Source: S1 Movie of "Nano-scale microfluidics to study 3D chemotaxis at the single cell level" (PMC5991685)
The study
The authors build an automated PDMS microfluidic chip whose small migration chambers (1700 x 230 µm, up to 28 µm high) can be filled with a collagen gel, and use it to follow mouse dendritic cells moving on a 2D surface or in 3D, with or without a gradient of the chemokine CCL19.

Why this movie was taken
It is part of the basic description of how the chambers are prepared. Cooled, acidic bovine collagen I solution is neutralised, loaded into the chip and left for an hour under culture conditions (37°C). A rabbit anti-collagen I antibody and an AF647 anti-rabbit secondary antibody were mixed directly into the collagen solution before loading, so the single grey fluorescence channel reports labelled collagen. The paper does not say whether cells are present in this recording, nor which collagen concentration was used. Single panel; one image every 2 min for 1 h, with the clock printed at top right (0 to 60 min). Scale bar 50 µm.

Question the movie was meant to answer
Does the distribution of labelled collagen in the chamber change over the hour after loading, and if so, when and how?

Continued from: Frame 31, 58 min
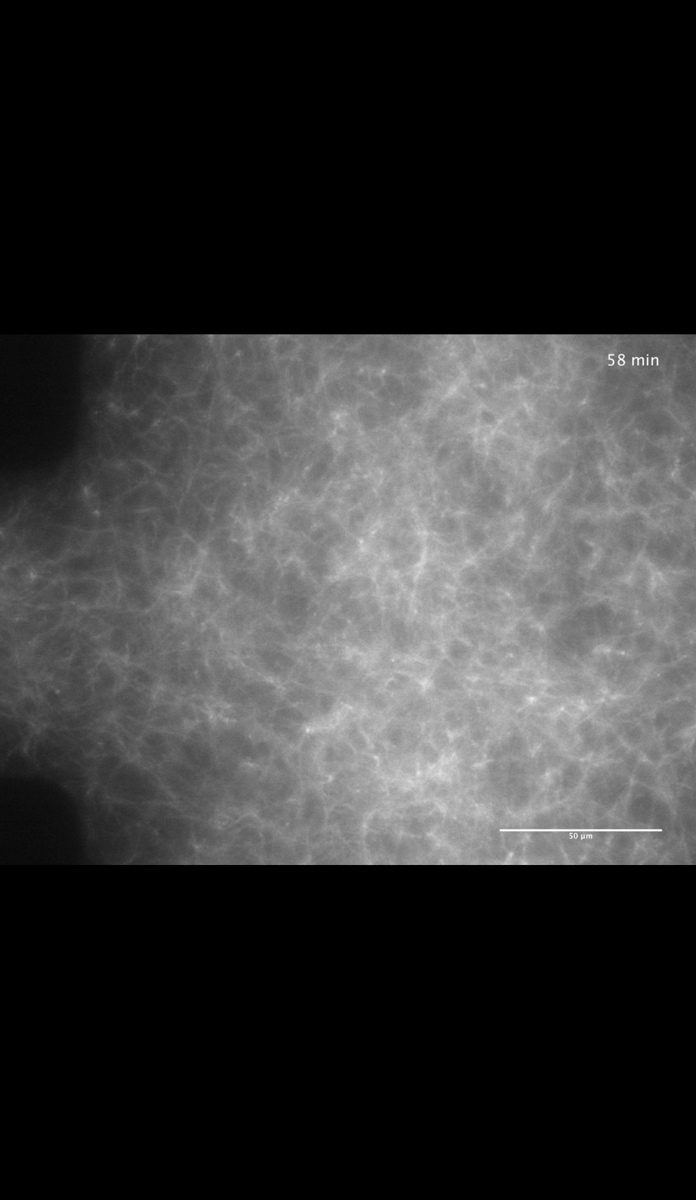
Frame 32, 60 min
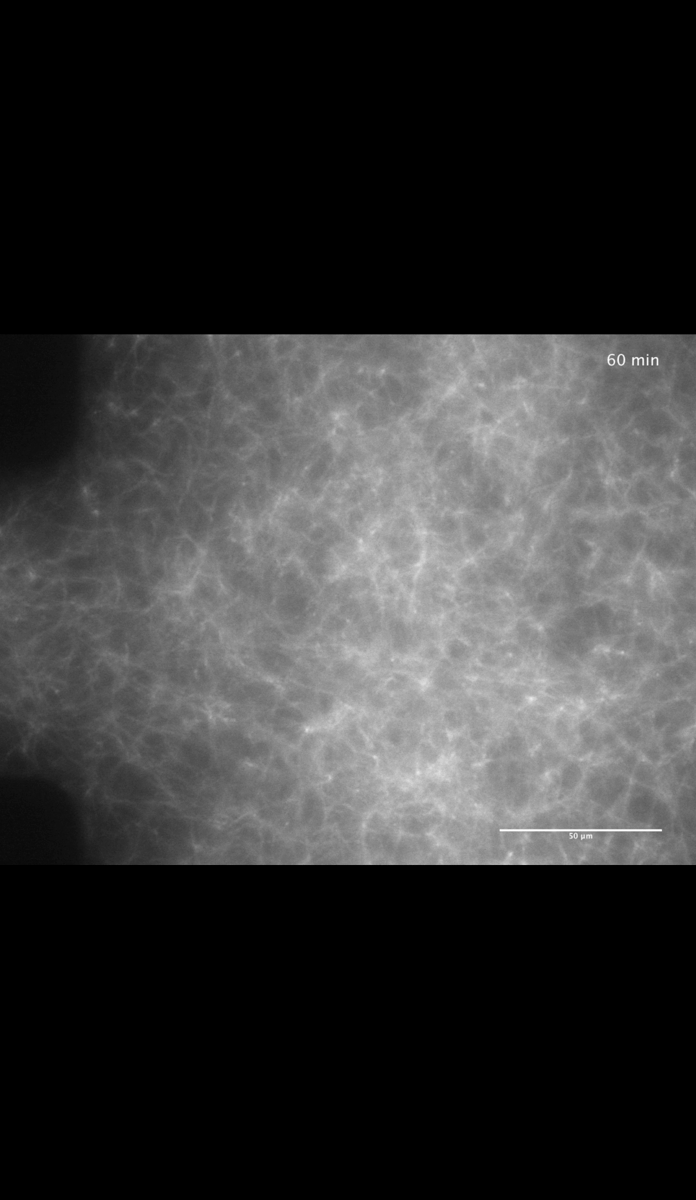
The collagen network ends the hour unchanged: from 58 to 60 min the same strands, junctions and large gap keep their places and sharpness, and the mesh still reaches the walls.

Over the whole hour, labelled collagen went from a dispersed haze to a fixed, branching mesh, mainly between about 6 and 16 min, and no visible rearrangement followed. Strand sites gained signal while gap sites lost it, so the mesh grew at the expense of the collagen around it. That course resembles the lag, growth and plateau known for collagen I assembly [PMC10945838], with fibrils probably halting once soluble helices ran low and entanglement locked them in place. No recognisable cell acted on the scaffold, so self-assembly alone can account for its pattern. Whether the gel is fully stiffened, or how much unassembled collagen remains in the haze, this label cannot tell.

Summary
Collagen I triple helices, soluble in cold acid, pack into staggered fibrils once neutralised and warmed; other work describes a lag, rapid growth and a plateau as monomers are depleted [PMC10945838]. Here labelled collagen was an almost uniform haze at 0 min and remained so until about 4 min. Faint mottling appeared by 6 min and a loose web of short strands by 8 min, at many sites and without a front from the walls, which suggests nucleation in the bulk. Between 8 and 12 min the strands lengthened, branched and brightened while the gaps darkened, fastest between 10 and 12 min, as helices probably docked onto existing fibrils and neighbours bundled. The opening and the regions beside the walls trailed the middle of the chamber by about one to two minutes. Bright junctions kept their places, so the fibrils were probably already linked. Reinforcement slowed by 14–16 min and was slight by 18 min. From then to 60 min the mesh held still, without measurable contraction or detachment from the walls, probably because soluble helices ran low and entanglement trapped the fibrils. Its contrast only crept up by about 5%. No recognisable cell acted on it.

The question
Yes. Labelled collagen changes from a nearly even distribution to a fibrous, uneven mesh, mainly between about 6 and 16 min, and then stays put. The movie answers this clearly for visible architecture: compare 0 min (haze), 8–12 min (growing mesh), 18 or 26 min (settled mesh), and 50 and 60 min (same strands and gaps). Between 0 and 18 min the sites of the brightest strands gained about 20% in signal and the sites of the darkest gaps lost about 11%, while the total rose only about 3%, so this is mostly local redistribution and not net gain. The movie answers only partly for the underlying molecules, because the haze mixes soluble collagen, free antibody and blurred fibrils. It does not report stiffness, and one chamber cannot show how reproducible the timing is.

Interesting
1. An elongated gap, about 28 by 15 µm, is clear by 12 min and never fills. It was absent up to 4 min and deepened in step with the fibrils, so sparse nucleation or local collagen depletion is likelier than an unlabelled cell, though a resting cell hidden by haze remains possible. Such gaps might ease a cell's path: in the study's companion recording a dendritic cell passes through a dark gap in stained collagen that remains open behind it. Confocal stacks with reflection imaging and a cell dye would test this.

2. Fibrils beside the walls and in the opening reach half their final contrast at about 11–12 min, against 9.5–10 min in the middle of the chamber. Slower warming, less collagen or a surface effect might delay assembly there. The lag is measurable, but my confidence in a chemical cause is low, because focus and chamber depth could mimic it. Confocal imaging at several depths, with walls of different coatings, would separate these.

3. Bright junctions visible by about 12 min persist to 60 min, so early assembly seems to fix the final pattern. I am fairly sure of the persistence, but antibody crosslinking may help create the junctions. Label-free reflection imaging with and without antibody, or with Fab fragments, would test that; changing temperature before or after 12 min would test early fixation.

